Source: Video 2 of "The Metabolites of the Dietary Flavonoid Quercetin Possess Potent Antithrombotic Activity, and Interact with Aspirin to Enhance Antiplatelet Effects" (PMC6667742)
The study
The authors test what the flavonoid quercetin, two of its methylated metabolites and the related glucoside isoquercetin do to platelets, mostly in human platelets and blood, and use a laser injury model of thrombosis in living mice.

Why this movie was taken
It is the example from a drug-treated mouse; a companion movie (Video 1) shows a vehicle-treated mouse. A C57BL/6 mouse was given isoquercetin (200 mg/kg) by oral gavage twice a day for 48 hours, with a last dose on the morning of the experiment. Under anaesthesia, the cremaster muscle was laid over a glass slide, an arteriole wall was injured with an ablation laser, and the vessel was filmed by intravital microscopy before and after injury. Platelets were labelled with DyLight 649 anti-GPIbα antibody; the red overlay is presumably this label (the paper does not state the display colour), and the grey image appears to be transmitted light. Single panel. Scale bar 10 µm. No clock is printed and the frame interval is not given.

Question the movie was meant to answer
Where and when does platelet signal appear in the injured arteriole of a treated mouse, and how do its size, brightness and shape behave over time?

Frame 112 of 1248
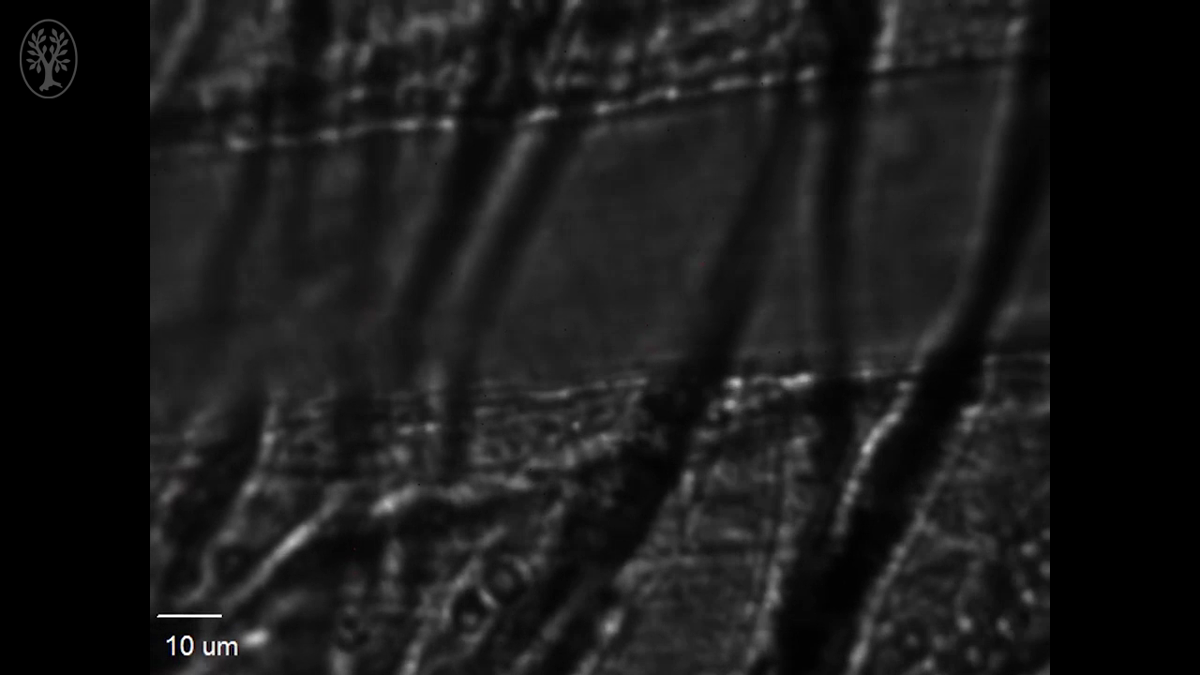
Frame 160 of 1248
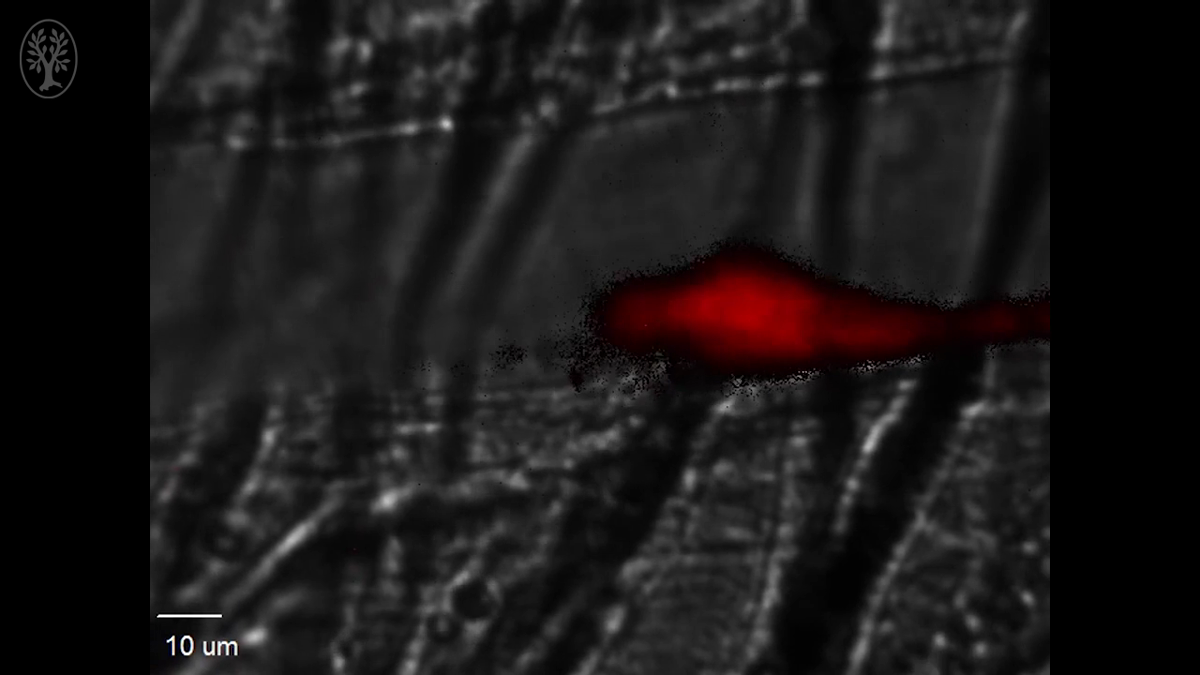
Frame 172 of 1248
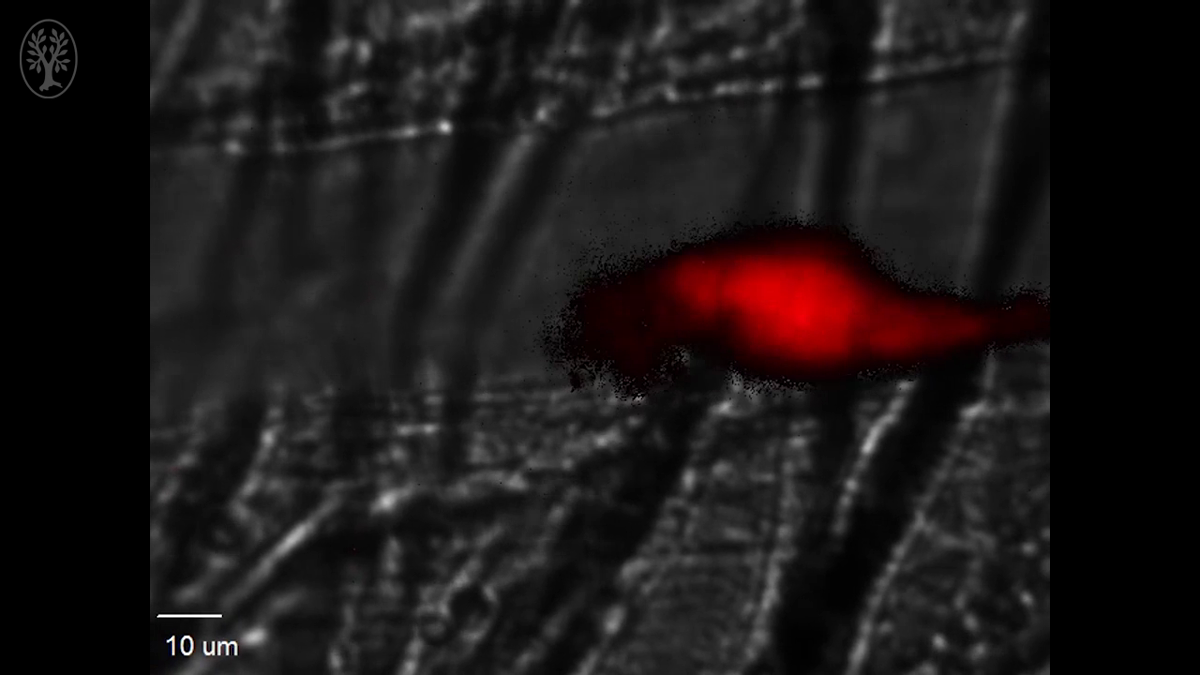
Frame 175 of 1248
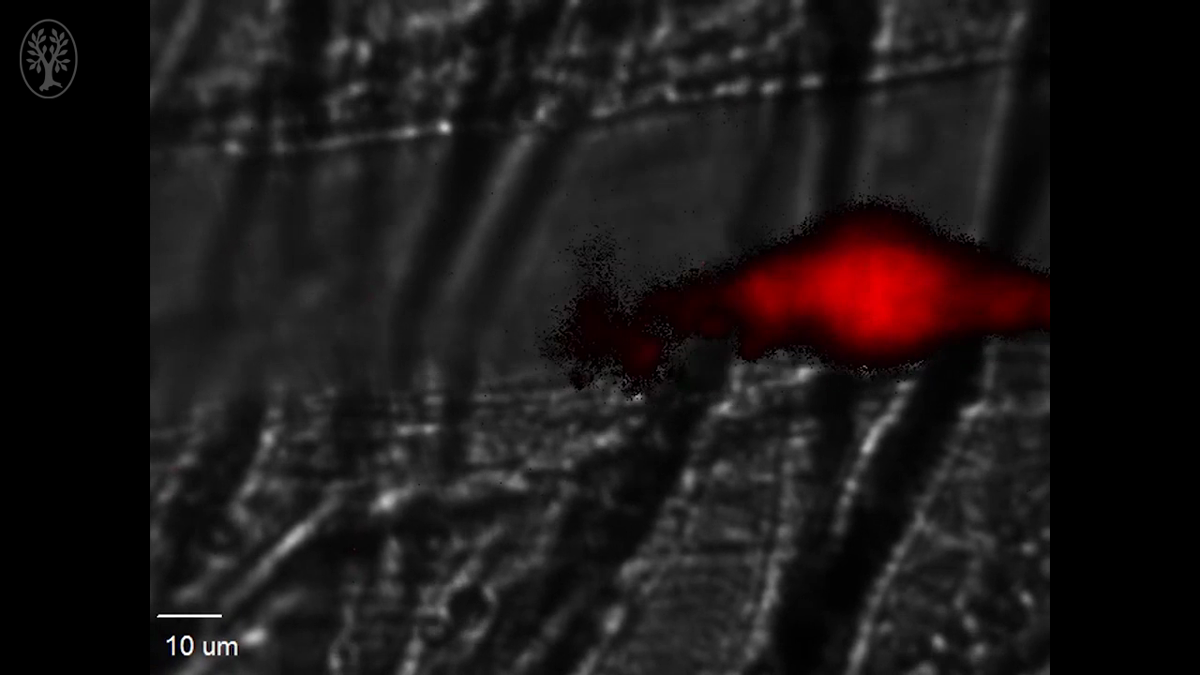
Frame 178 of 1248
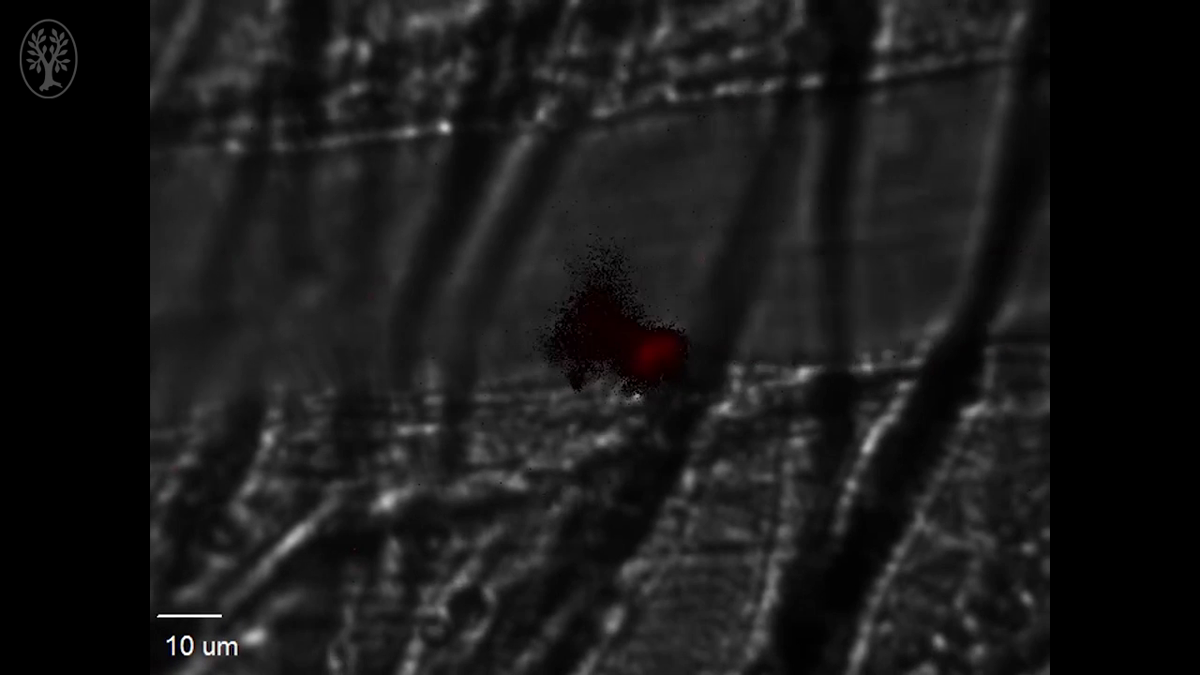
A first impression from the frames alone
The first thrombus is a long mass anchored only at its upstream end, and it tears away almost whole. Seen: at frame 143 anti-GPIbα signal lies in several separate patches along tens of µm of wall. Much of it sits a little inside the wall line, and the early spur is the clearest contact. By 160 the patches have merged. At 172-175 the dense part slides downstream and the upstream part thins to a neck. By 178 only a small remnant beside the spur is left, and the wall beneath the lost mass carries no signal. Inference: the downstream patches were probably held by other platelets, by strands or out of plane, so drag on a long body loaded one short anchor. Known: outer platelets in laser thrombi are loosely packed. The vehicle example lost its first mass in stages, so near-whole loss may be a treatment effect or chance.

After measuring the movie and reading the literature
First clot slides away, leaving a small remnant
In one laser-injured vessel of a mouse given the flavonoid, the first long platelet clot slid downstream as one body and 97% of its signal was gone within six frames, but the one untreated vessel also lost 93% of its first clot, more slowly, so no drug effect is shown.

What cannot be tested here comes first: depth, wall chemistry, forces, and any count beyond one event per arm. The upstream hold and the drug effect are therefore separate claims of different strength.

When an arteriole wall is burnt by a laser, platelets pile up and part of the pile is usually swept away. In this one treated vessel the event is real. Patches at 142 become one body at least 78 um long by 160, running off the field. Its summed signal peaks at 172 and is 97.3% lower by 178, at any threshold tried, without drift, defocus or saturation. It is caught in mid-departure at 175.

From 166, strips along the body move together, 6-10, then 20-26, then 67-102 px per three frames. In that last step the upstream remnant moves only 4-11 px. The body's half-maximum edge lies 2.5-6.7 um inside the wall in 4 of 4 columns, although its blurred edge appears to touch; the same measure finds overlap for most upstream columns of the later stable thrombus. Nothing above pre-injury level remains downstream. So a mainly upstream hold at release is likely (about 75%). Against this, the upstream end could not be shown to be still before 172, and the spur is mere speckle at 157-166, so the spur is not proven to be the anchor. Weak or out-of-plane contact also remains possible.

The comparison does not support a drug effect. The vehicle's first mass reached the same displayed sum (3.24M) and lost 92.6%, with its body advancing 20-26 px per step in three of the last four trackable steps while its upstream patch moved 6 px or less. Its final departure is a 75% step that could not be tracked. The difference is tempo: about 60 frames against six or fewer, one vessel each. The published group medians dip early in both arms.

The paper says treated thrombi rose normally, became unstable and embolised, and cites this video; the passages read do not describe this release, and Fig. 5G skips the treated vessel's first mass. Nearest opened work reports entire loose thrombi detaching in beta3 mutants, counts large emboli in this laser model, and shows a few tube clots held at the leading edge until it failed. What remains new is a measured description of one event of a known kind.

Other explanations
1) Weak or out-of-plane wall contact that peeled during the creep: about 20-25%. For: acceleration over 166-175, projection only, threshold edge meets the wall line. Against: nearly equal shifts in all strips, persistent half-maximum gap, no residue. 2) Treatment effect on the manner of loss: about 15-20%. For: 97.3% in <=6 frames v 92.6% in about 60. Against: vehicle lost nearly all too from an equal displayed peak (3.24M in each), and the published group medians in Fig. 5F show an early peak and dip in both arms. 3) Differences in vessel, flow or injury size: likely contributor, about 50%; vehicle's injured wall looks longer. 4) Imaging artefact: <3%; drift, focus, saturation and repeats excluded, and the mass is seen displaced at 175.

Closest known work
Nearest: PMC5576334 (opened; fits the Feng et al. study the source cites): in beta3 DiYF mice parts of or entire thrombi were loosely packed and easily detached by flow, about 7 large thrombi washed away per mouse, none in most wild types. Same: near-whole loss. Different: carotid, 100-200 um thrombi, genetic defect. PMC6899896 (opened): cremaster laser model; counts emboli >25% of maximum size, raised in Bambi-/- or with hirudin, and mentions normal shedding in this model. Same model and event; no break position in passages read. PMC10482921 (opened): bovine clots in a tube; 23 of 32 began at the downstream end, usually with the whole clot soon following, a few stayed held at the leading edge until it failed; 16 left whole. Same mechanics, centimetre scale. PMC10771506 (opened): modelling from mouse cremaster laser data; embolisation is a discrete rapid volume change after slower deformation. PMC8445961 (not opened, summary): pedestals and vaults in venous puncture thrombi, loose analogy. Left as new: only the measured slide, gap and remnant of one event.

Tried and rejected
Drift, defocus and repeated frames, saturation and threshold choice do not explain the loss. The first measure included the publisher logo and was replaced. Strip tracking before 166 scatters because growth and motion mix. My first reading, that the mass touched the wall in projection before release, used a fixed threshold and was narrowed: the half-maximum edge stays off the wall. My first statement that the vehicle's last bulk was tracked leaving was also narrowed: its body moved 20-26 px per step in 235-244 while the upstream patch moved 0-3, but the 244-247 step could not be tracked (correlation 0.59). The idea that vehicle kept much of its first mass was rejected (92.6% lost). Later treated losses (46% at 541-544, 34% at 565-568) removed the downstream lobe but not the core.

